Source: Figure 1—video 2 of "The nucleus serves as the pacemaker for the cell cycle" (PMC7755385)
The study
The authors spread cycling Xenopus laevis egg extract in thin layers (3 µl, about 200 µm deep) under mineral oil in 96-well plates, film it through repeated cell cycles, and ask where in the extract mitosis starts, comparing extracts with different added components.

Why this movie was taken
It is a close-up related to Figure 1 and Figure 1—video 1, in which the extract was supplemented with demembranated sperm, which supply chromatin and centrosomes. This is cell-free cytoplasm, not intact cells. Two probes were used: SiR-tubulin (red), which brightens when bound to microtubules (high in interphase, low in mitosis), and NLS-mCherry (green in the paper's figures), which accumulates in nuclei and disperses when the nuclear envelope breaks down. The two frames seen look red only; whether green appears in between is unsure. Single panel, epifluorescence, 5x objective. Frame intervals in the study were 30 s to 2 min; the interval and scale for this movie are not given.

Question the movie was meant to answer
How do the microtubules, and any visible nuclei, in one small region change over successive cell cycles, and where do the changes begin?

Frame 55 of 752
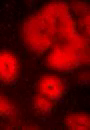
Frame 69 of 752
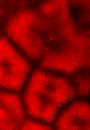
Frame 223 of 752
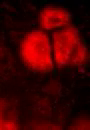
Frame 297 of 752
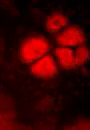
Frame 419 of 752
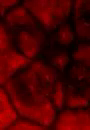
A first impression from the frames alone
Early-regrowing nucleated asters take over cytoplasm held by late asters without nuclear points. At 69 the lower field is filled by asters without clear nuclear points. The middle one reforms late, at about 151, is large at 172, and is a small territory below the nucleated asters at 258. By 322 a nucleated sister has grown into much of this space, and by 408 its territory fills it. Because exit begins at the nucleated sites, their asters can reach the space before the late organisers grow. Inference: a small phase lead becomes a territorial advantage each cycle, so nucleus-bearing lineages would spread through the cytoplasm by timing as well as by doubling.

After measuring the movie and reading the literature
Nucleated compartments squeeze out one neighbour without nucleus
In one thin layer of frog egg extract, compartments with nuclei spread over several cycles and erased a neighbour without a visible nucleus, but neither earlier microtubule regrowth nor division has been shown to be the cause.

What is missing comes first. The cause needs lead and division separated, in phage-DNA nuclei without centrosomes and in centrosomes with aphidicolin. I did not open those movies. The one independent sperm extract I measured did not show extra gain by nucleated compartments.

The observation is real for one organiser. In the close-up, a compartment without a visible nucleus restarts 8, 26 and 38 frames after the nucleated site in successive cycles, then does not restart. Its boundary with the nucleated cluster moves from row 71 to 84, about 95-105, and 128. The organiser re-forms 15 px further away, near the centre of the off-centre territory it had been left; its area then halves before it is lost. A dim disc at its old centre appears pushed and overrun. Two other organisers without visible nuclei differ: one shrinks but stays, and one, 26-44 frames late for five cycles, keeps its ground and position. So 1 of 3 was lost, and flow of the whole field is unlikely.

In the whole well, the same extract, nuclear territories rise from 12% to 51% of the area; 0 of 48 interior ones were lost against 57 of 229 without nuclear signal. Nucleated compartments gain more from neighbours than pairs without nuclei do, and in a joint model nuclear status counts while lag does not. Among 44 interior nucleated compartments, gain follows the number of descendant asters (rho 0.55), not lead (rho 0.06); only 7 were undivided, one of those grew 1.32-fold, and count and area share one segmentation.

Timing is not excluded. Earlier members of pairs without nuclei gain on average, with or without sperm, and later members are lost more often. In the second sperm extract, loss beside nucleated compartments rises with lag, from 7% to 57% (the last N=7), while their area gain does not exceed that of other pairs. Yet lag does not separate lost from surviving territories overall (p=0.97 and 0.77), and small size does.

My reading: in this well, order of regrowth, division and loss of small compartments probably act together. The first reader's wider claim, that lead grows into territory each cycle, is only partly supported.

The source paper plots the early fall in compartment number (Figure 1D) and states that only sperm compartments divide; I found no territorial analysis. A 2026 Nature paper shows asters invading one another and compartments coarsening in such extract. What is left is a stepwise case across mitoses, of a known kind.

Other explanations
1. Regrowth lead gives territory (first reader): about 0.25. For: earlier members of pairs without nuclei gain on average (1.4, CI 1.0-1.9 in fig1; 0.76, CI 0.54-0.98 in fig3) and later members are lost more often (186 v 118 of 743; 254 v 118 of 1,458). Nucleated-pair gain is higher above 3 samples lag (about 7) than below (1.5-2.0), and fig3 slope is 0.24 (0.11-0.39). In fig2-video2 the late neighbour of a nucleated compartment is lost more as lag grows: 0.07, 0.13, 0.29, 0.57 (N=182, 103, 51, 7). Including edges, lead correlates with area ratio (N=68, rho 0.28, p=0.019) and within undivided (N=13, rho 0.66, p=0.013). Against: lag does not separate lost from surviving (p=0.97 fig1, 0.77 fig3); in fig1 later survivors without nuclei gain slightly more (rho 0.22, p=0.005); nucleated-pair lag-gain rho 0.07, p=0.37; the bottom-right organiser. Late, spurious seeds could inflate the "for" counts.
2. Coarsening, small compartments lost whatever their nuclei: about 0.2. For: lost ones are smaller (648 v 1,116 px; 407 v 1,054 px), losses without sperm (79 of 425), and a nuclear neighbour does not raise loss (23/105 v 34/124, p=0.36). Against: the excess gain of nucleated pairs in fig1. Noise inflates small losses.
3. Bulk flow: under 0.05. The bottom-right organiser stays within about 1 px over cycles 1-5; within-cycle correlation shifts up to 4 px are ambiguous.
4. Organiser fails for an unrelated reason: about 0.1; its disc is still visible when overrun, which does not exclude it.
5. Focus or display artefact: under 0.03.

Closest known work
Nearest that I opened: PMC12979205 (Nature 2026; keyword passages). Asters in Xenopus extract invade one another; the invading aster gains at the other's expense, speed depends on mass difference, compartments coarsen, and cell-cycle length limits this. Same: one aster invaded and lost, coarsening, recentring. Left as new: only that here the boundary advances in steps over successive mitoses, beside nucleated compartments, in one well.
PMC7755385 (source; read in part): nuclei are pacemakers and only sperm compartments divide; no territorial analysis seen.
Abstracts only: PMC7314552, nuclei set the origin of mitotic waves, timing not territory; PMC12516129, acentrosomal asters organise compartments; PMC5207775, asters grow as travelling waves.

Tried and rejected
Template matching of the close-up to the whole well found no convincing registration; the two were matched by eye, with a rotation. A first indexing of cycles mixed them; region growing replaced it. Withdrawn from my earlier draft: "spread is mainly by division" as a general claim, and "the nucleated area did not grow with one nucleus" (the cycle 0 area probably includes another lobe). I had also left out the fig2-video2 pair rows; those printed are now given, the rest was cut off. The nuclear detector has false positives from bubbles and the rim in fig3-video1. fig5-video1 and fig4-video2 were not opened (call limit).

